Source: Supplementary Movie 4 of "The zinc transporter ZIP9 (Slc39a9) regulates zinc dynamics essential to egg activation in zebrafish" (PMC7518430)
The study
The authors made a zebrafish strain with a CRISPR/Cas9 stop-codon insertion in zip9, which encodes a zinc transporter that is also a membrane androgen receptor. They compare mutant and wildtype females, their eggs and offspring, and examine zinc in eggs at activation.

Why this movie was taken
It is the zip9-/- half of a pair; a separate movie shows a wildtype egg. One egg stripped from a zip9-/- female and held in meiosis II arrest was put in a dish, and a 15 µl drop of water containing 50 µM FluoZin-3 was added. The water activates the egg. FluoZin-3 (green) does not enter cells and is brighter when it binds zinc, so it reports zinc outside the egg. Single panel; imaging began once the drop was added. One image about every 2 s for about 10 min, with a clock printed in the frames; exposure 90 ms. Scale bar 200 µm.

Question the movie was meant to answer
Does the zinc signal outside a zip9-/- egg change after activation, and if so when, where and by how much?

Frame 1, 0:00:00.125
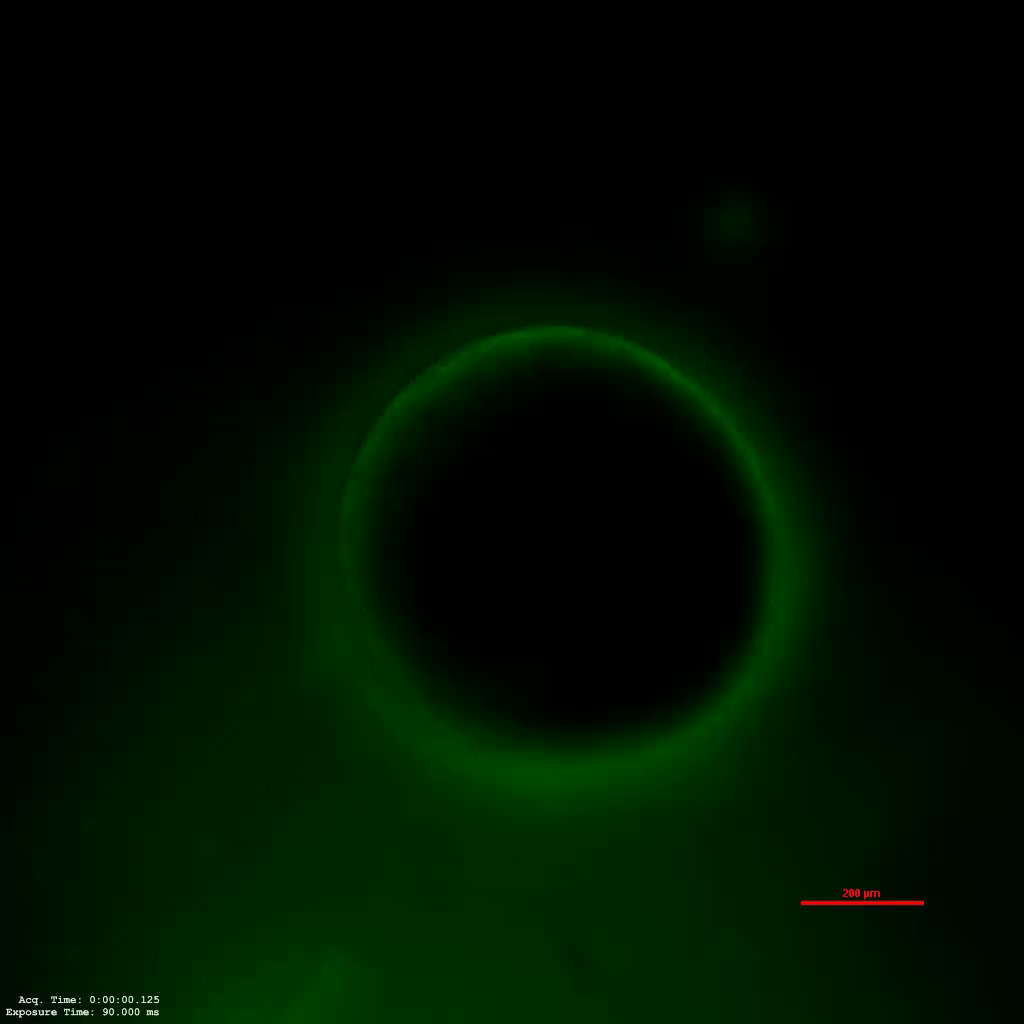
The subject is a single zebrafish egg, a yolk-rich cell about 0.7 mm across inside a close-fitting chorion, stripped while arrested in meiosis II. In zebrafish, fresh water activates the egg even without sperm. Cytosolic calcium rises, cortical granules beneath the membrane fuse and empty their contents, and the chorion lifts away as a fluid-filled perivitelline space forms. Mammalian eggs release zinc from cortical vesicles at activation, and the fall in cellular zinc helps them leave meiotic arrest. ZIP9 belongs to a family that moves zinc into the cytosol from outside or from organelles, so an egg made without it may have loaded or stored zinc abnormally. The experiment asks whether this mutant egg still exports zinc.

The egg has only just met water, and this frame shows no distinct burst of zinc. FluoZin-3 gives a dim, fairly continuous rim at the egg surface and leaves the interior dark, as expected for a dye that stays outside. The rim hugs the egg, with no clear perivitelline gap. The surrounding fluid is brighter on one side, probably from uneven mixing of the drop or zinc in carried-over ovarian fluid. Dye near the surface could itself produce this rim, so it serves as the baseline rather than evidence of release.

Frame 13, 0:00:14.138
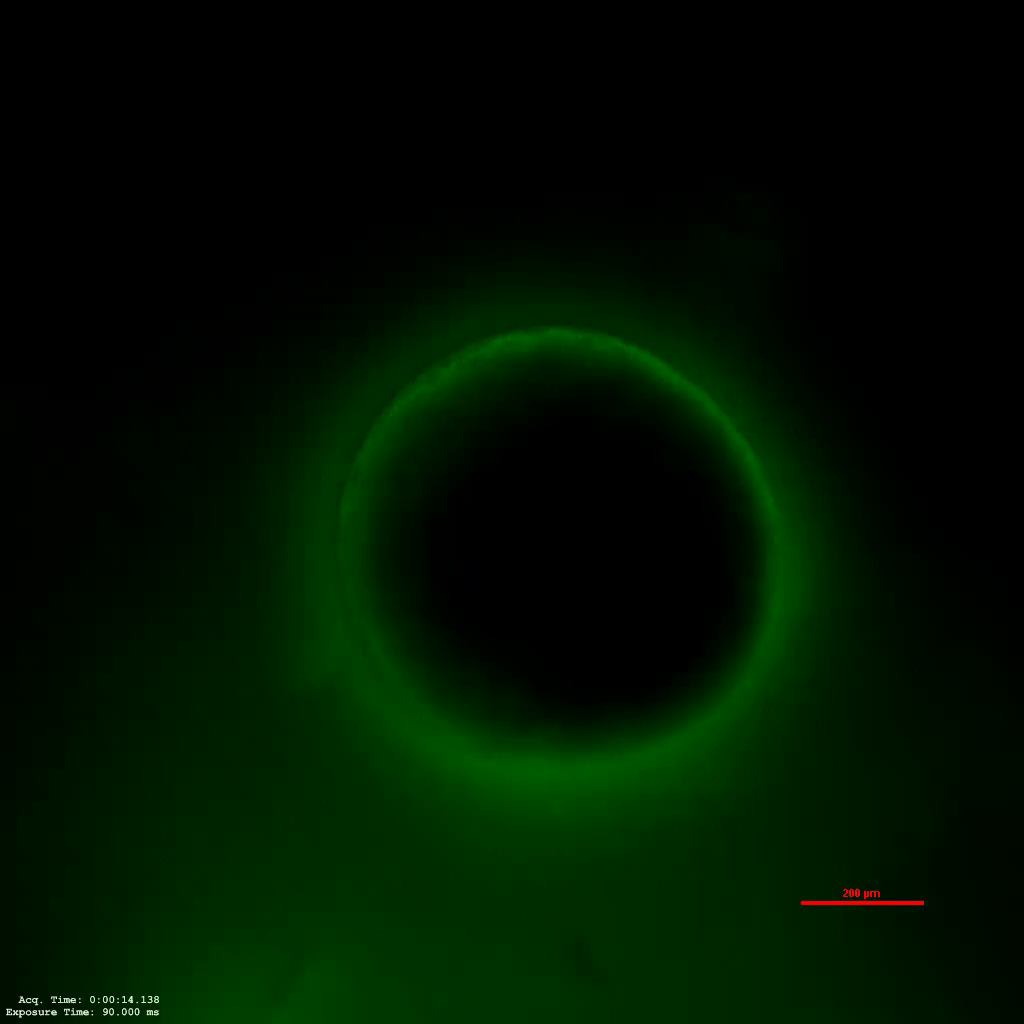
Zinc reaching the dye just outside the mutant egg seems to be rising slowly. Over these 14 seconds the FluoZin-3 rim brightens modestly and steadily around most of the circumference, and its halo spreads a little into the nearby fluid. The more distant fluid hardly changes, so the gain is centred on the egg. That would fit a small early zinc efflux across the egg surface, but dye still collecting at the chorion, or binding zinc already held there, could give the same slow, nearly uniform rise.

The egg shows no sudden flash or wave crossing its surface. Its outline keeps the same size, and the chorion has not visibly lifted. In zebrafish, the calcium rise precedes most cortical granule exocytosis, which takes tens of seconds to minutes, so any granule-borne zinc may be largely still to come. The interior stays dark, giving no sign that dye has entered the cell.

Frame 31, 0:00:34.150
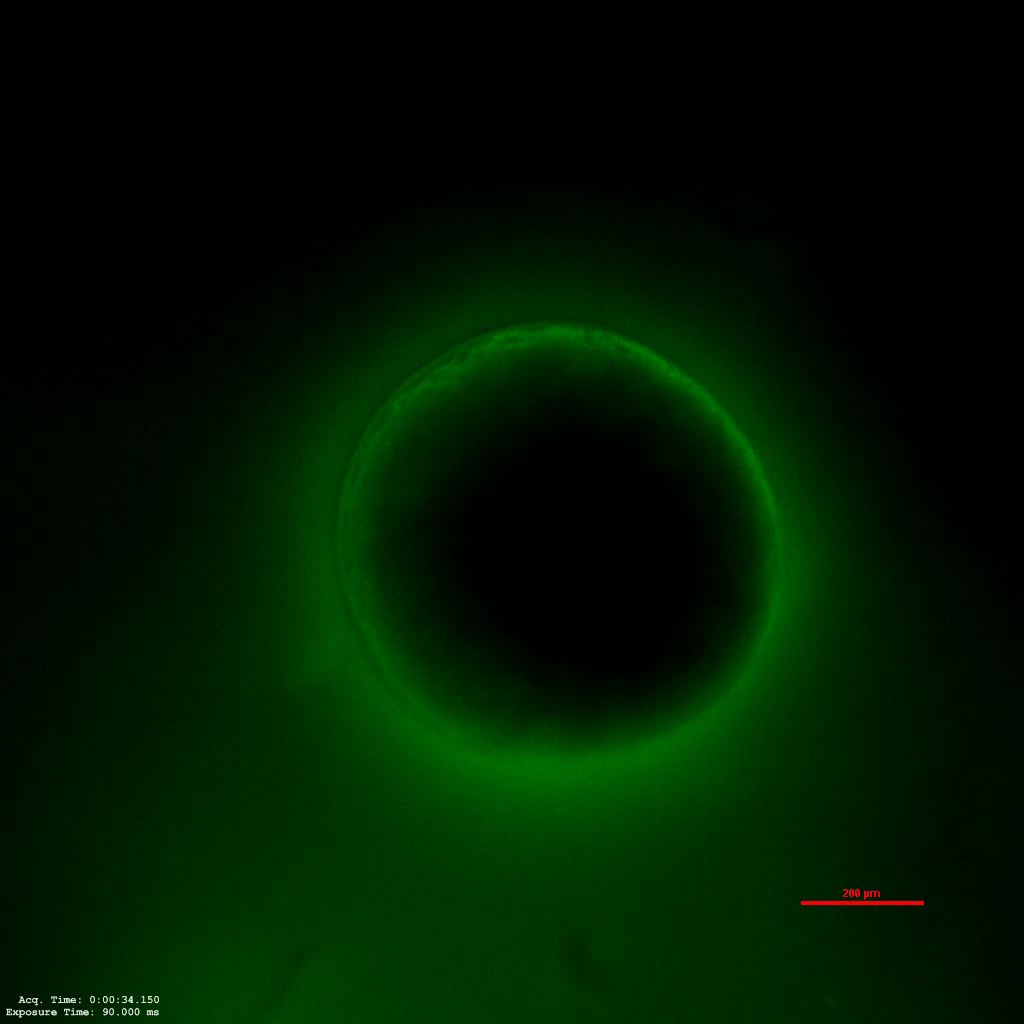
The mutant egg's surface is probably beginning its cortical reaction, while zinc-reporting signal around it keeps climbing gradually rather than bursting. The FluoZin-3 rim and nearby halo brighten a little further over these 20 seconds, with no flash or travelling wave. The wider fluid brightens slightly too, so dye still mixing in could account for part of the gain.

The clearer change is in texture: along one arc, the smooth rim becomes wrinkled and granular, and a fine outer contour, probably the chorion, starts to separate from the bright layer beneath it. The outline expands by only a few micrometres. Early cortical granule exocytosis would roughen the membrane and draw water under the chorion this way, though a small focus shift could also sharpen these details. If granules are opening here, any zinc they release is modest so far. Signal reaches slightly farther inward, but most likely comes from the curved surface out of focus, since the centre stays dark.

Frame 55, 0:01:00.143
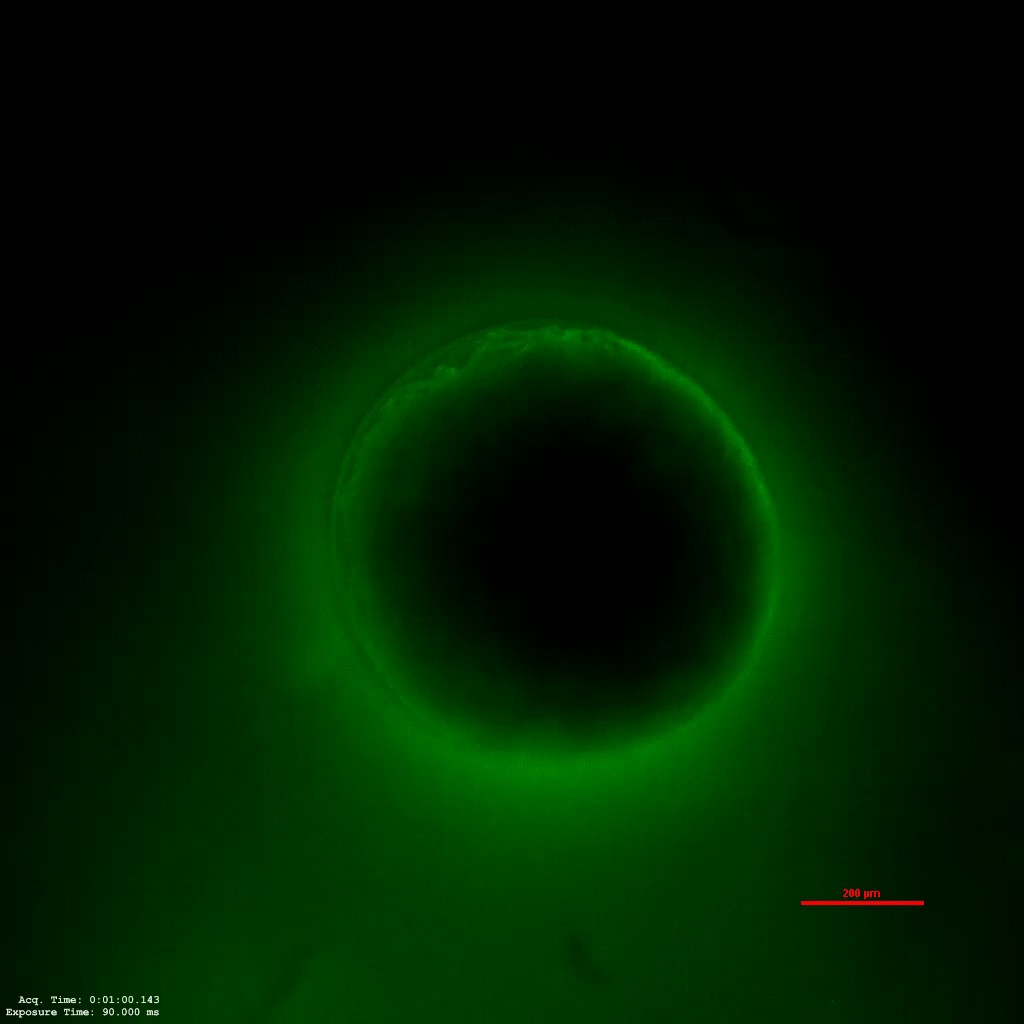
The mutant egg is now starting to lift its chorion, so activation and the cortical reaction are probably under way without ZIP9. Along the arc that had wrinkled, the egg surface draws inward into uneven scallops while the chorion stays smooth, opening a shallow gap of roughly 20 µm. Its progressive widening makes a focus shift a less likely explanation for the earlier texture. Exocytosed granule contents would draw water in beneath the chorion this way. Elsewhere the two layers remain close, so separation is uneven.

FluoZin-3 signal still climbs slowly, mostly in the halo just outside the egg, with no flash or wave. The new gap is no brighter than the fluid outside, although small bright clumps dot the retracting surface. These could be zinc-rich granule contents still attached, or simply membrane folds. Any release so far looks gradual, but dye crossing the chorion slowly could hide zinc trapped beneath it.

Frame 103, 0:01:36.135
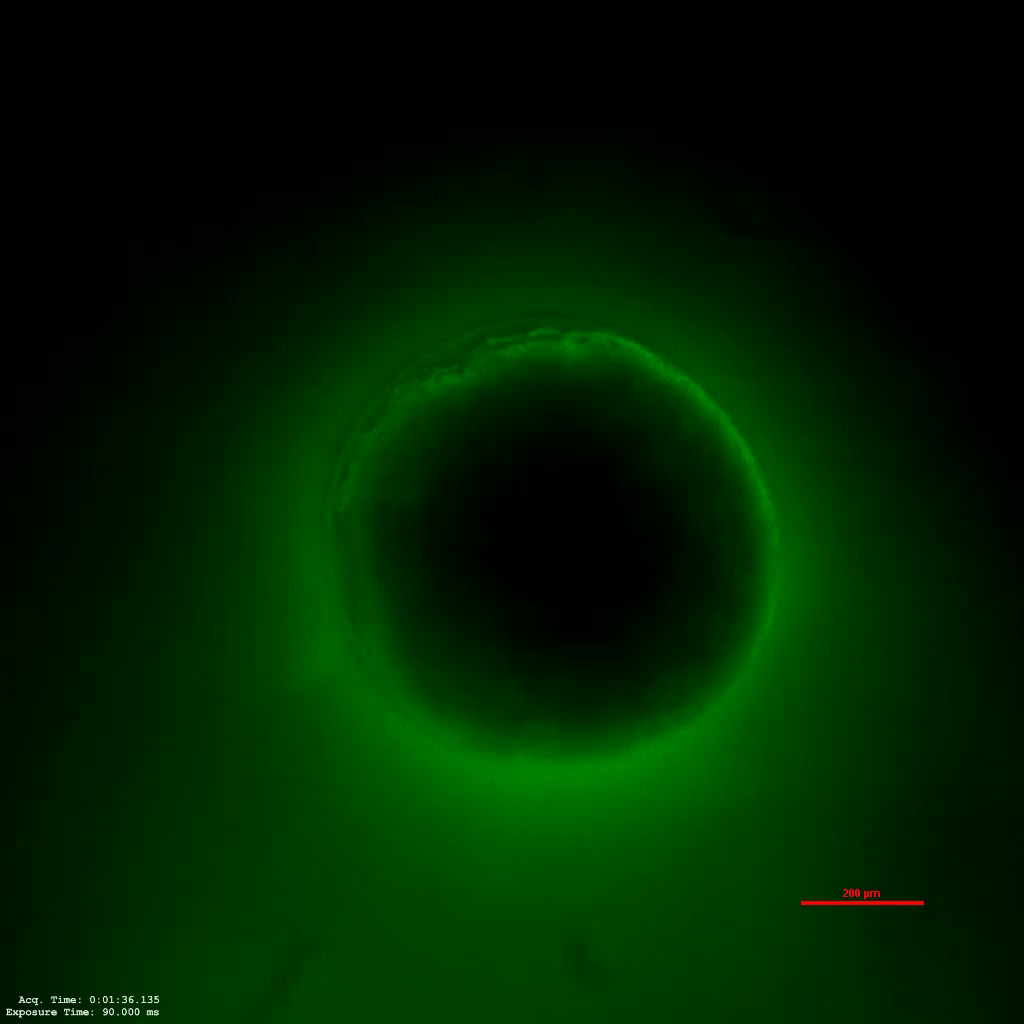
The mutant egg is extending its perivitelline space, so the cortical reaction seems to be advancing slowly without ZIP9. The gap that opened along the wrinkled arc now runs farther down the adjoining flank. Two movements make it: the cell surface draws inward, by up to about 15 µm on the arc, and the chorion there rises by roughly 10 µm. Swelling granule contents drawing in water would lift the chorion in this way. On the opposite side the layers still look closely apposed, which suggests that granules there have opened later or less fully.

Zinc-reporting signal outside the egg keeps rising in small, steady steps, with no pulse as the gap spreads. The FluoZin-3 gain is mainly in a broadening halo, while the surface rim hardly changes. Slow zinc efflux diffusing away for tens of seconds could spread over this distance, but continued dye mixing and out-of-focus light would look similar. The gap is about as bright as the fluid just outside the chorion, giving no sign of a concentrated zinc store emptied beneath it, unless dye is still scarce there.

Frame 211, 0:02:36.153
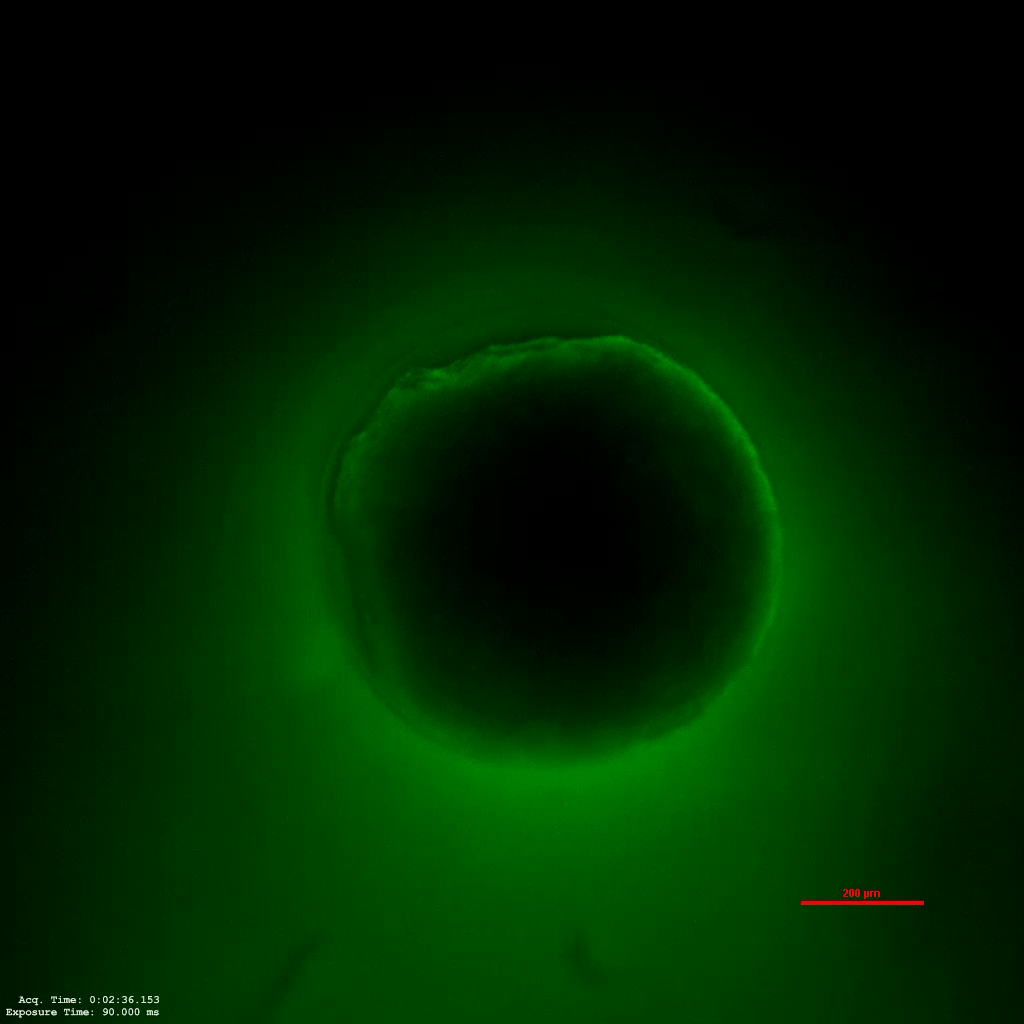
The mutant egg now raises its chorion fastest, but on one side only. Over the arc that wrinkled first, the chorion moves out by about 15 µm in this minute while the egg surface beneath stays drawn in, so the perivitelline gap there reaches roughly 20 to 45 µm. That fits osmotic swelling of granule contents under the chorion, at a modest scale. The fine scallops merge into broader, flatter folds, and a long shallow indentation becomes clearer down the adjoining flank. Membrane added by exocytosis being taken back in, together with actin contraction, could reshape the surface this way; osmotic adjustment to water could too. The opposite side, smooth until now, turns slightly uneven, suggesting that cortical change is reaching it late.

Zinc outside the egg still shows no pulse. The FluoZin-3 rim stays about as bright as before, reaching its highest level on the formerly smooth side, while the halo gains only about a tenth and keeps spreading. The rise is slowing near the egg while fluid farther away continues to brighten. That fits dye, or an early modest release of zinc, diffusing outward from around the egg, although bulk mixing may contribute.

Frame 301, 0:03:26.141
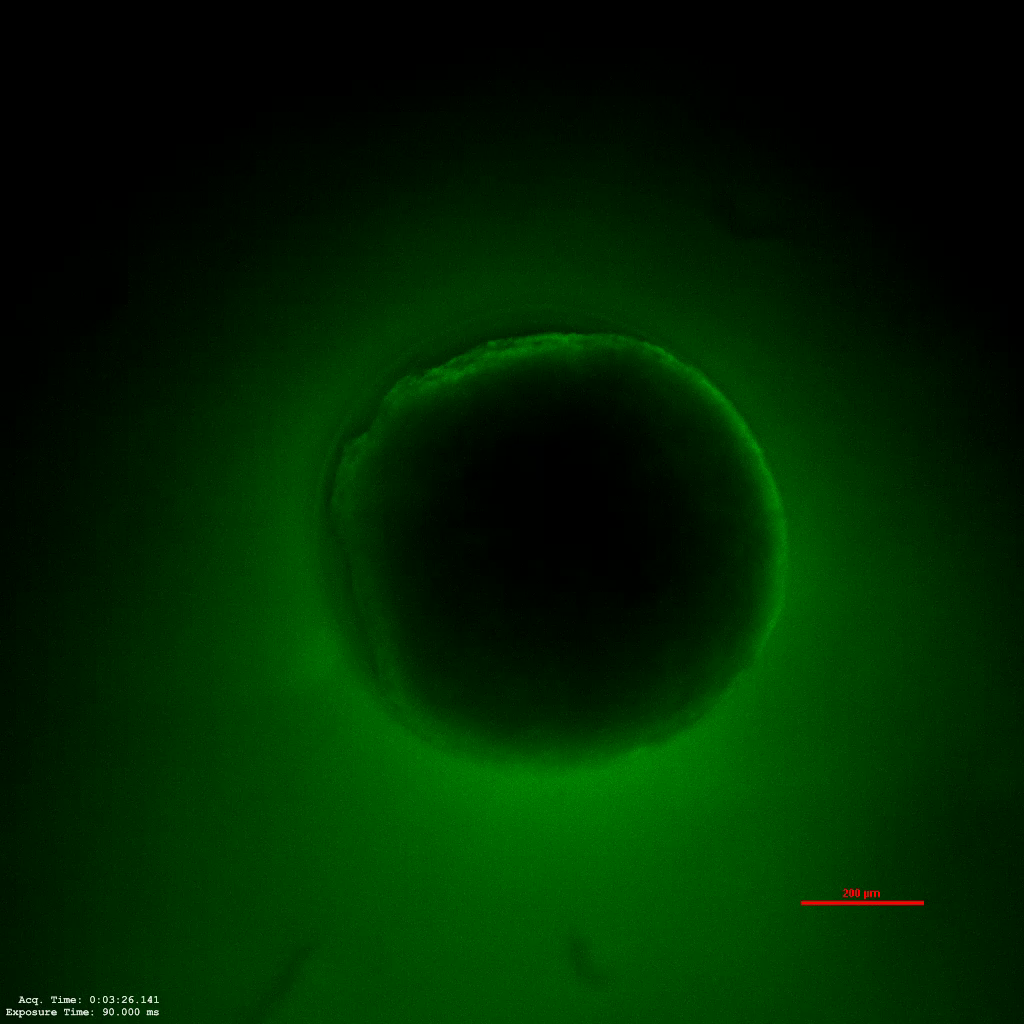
The mutant egg keeps slowly reshaping its cortex, with only slight swelling of the whole egg and chorion. Along the first-wrinkled arc, coarse folds settle into a finer, granular band under a smoother outer contour, while a sharp notch persists at the arc's edge. The flank indentation remains shallow, and the opposite lower side becomes more uneven, supporting late, patchy cortical change there. The outline grows by perhaps 5 to 10 µm on the smoother side, which could reflect weak water uptake beneath the chorion or slight settling of the egg. Continuing membrane retrieval and actin contraction probably smooth the folds.

The egg still produces no zinc pulse more than three minutes after wetting. The FluoZin-3 halo has almost stopped rising and the rim is slightly dimmer, so the early gain looks closer to a plateau than to continuing release. Near-balanced dye diffusion and bleaching could also flatten the signal, and the gap remains no brighter than the outside fluid.

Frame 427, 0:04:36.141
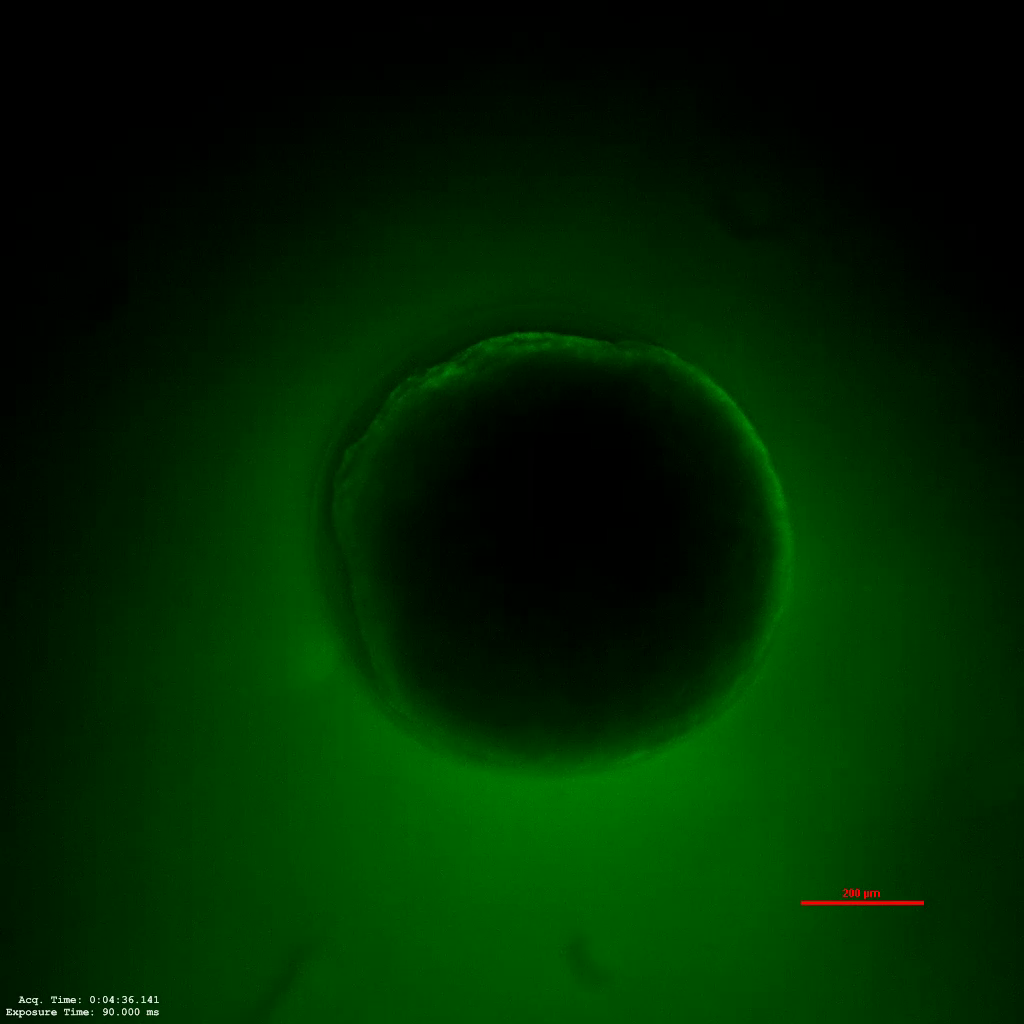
The mutant egg is separating from its chorion on a second front, minutes after activation. Along the opposite lower side, which had turned uneven, a smooth outer contour, probably the chorion, comes away from the rough cell surface and leaves a thin gap of perhaps 10 to 15 µm. This supports a late, weaker cortical change there. That outline also shifts outward by about 5 to 10 µm, while the chorion over the first-wrinkled arc has stopped rising.

The cell surface keeps reshaping beneath it. The sharp notch at the edge of the first arc flattens, while at the arc's other end the surface pulls inward by 15 to 20 µm, mostly after about 4:00, leaving a low bulge between notch and dent. The chorion does not follow the dent, so the change belongs to the cell. Slow actomyosin contraction and membrane retrieval probably move the folds this way, although release of a local attachment to the chorion would also let the surface fall inward.

Reshaping brings no detectable zinc pulse. The FluoZin-3 halo stays at its plateau and the rim dims by up to about 15 per cent, giving no sign of renewed efflux; bleaching or dye spreading could still mask a weak, continuing release.

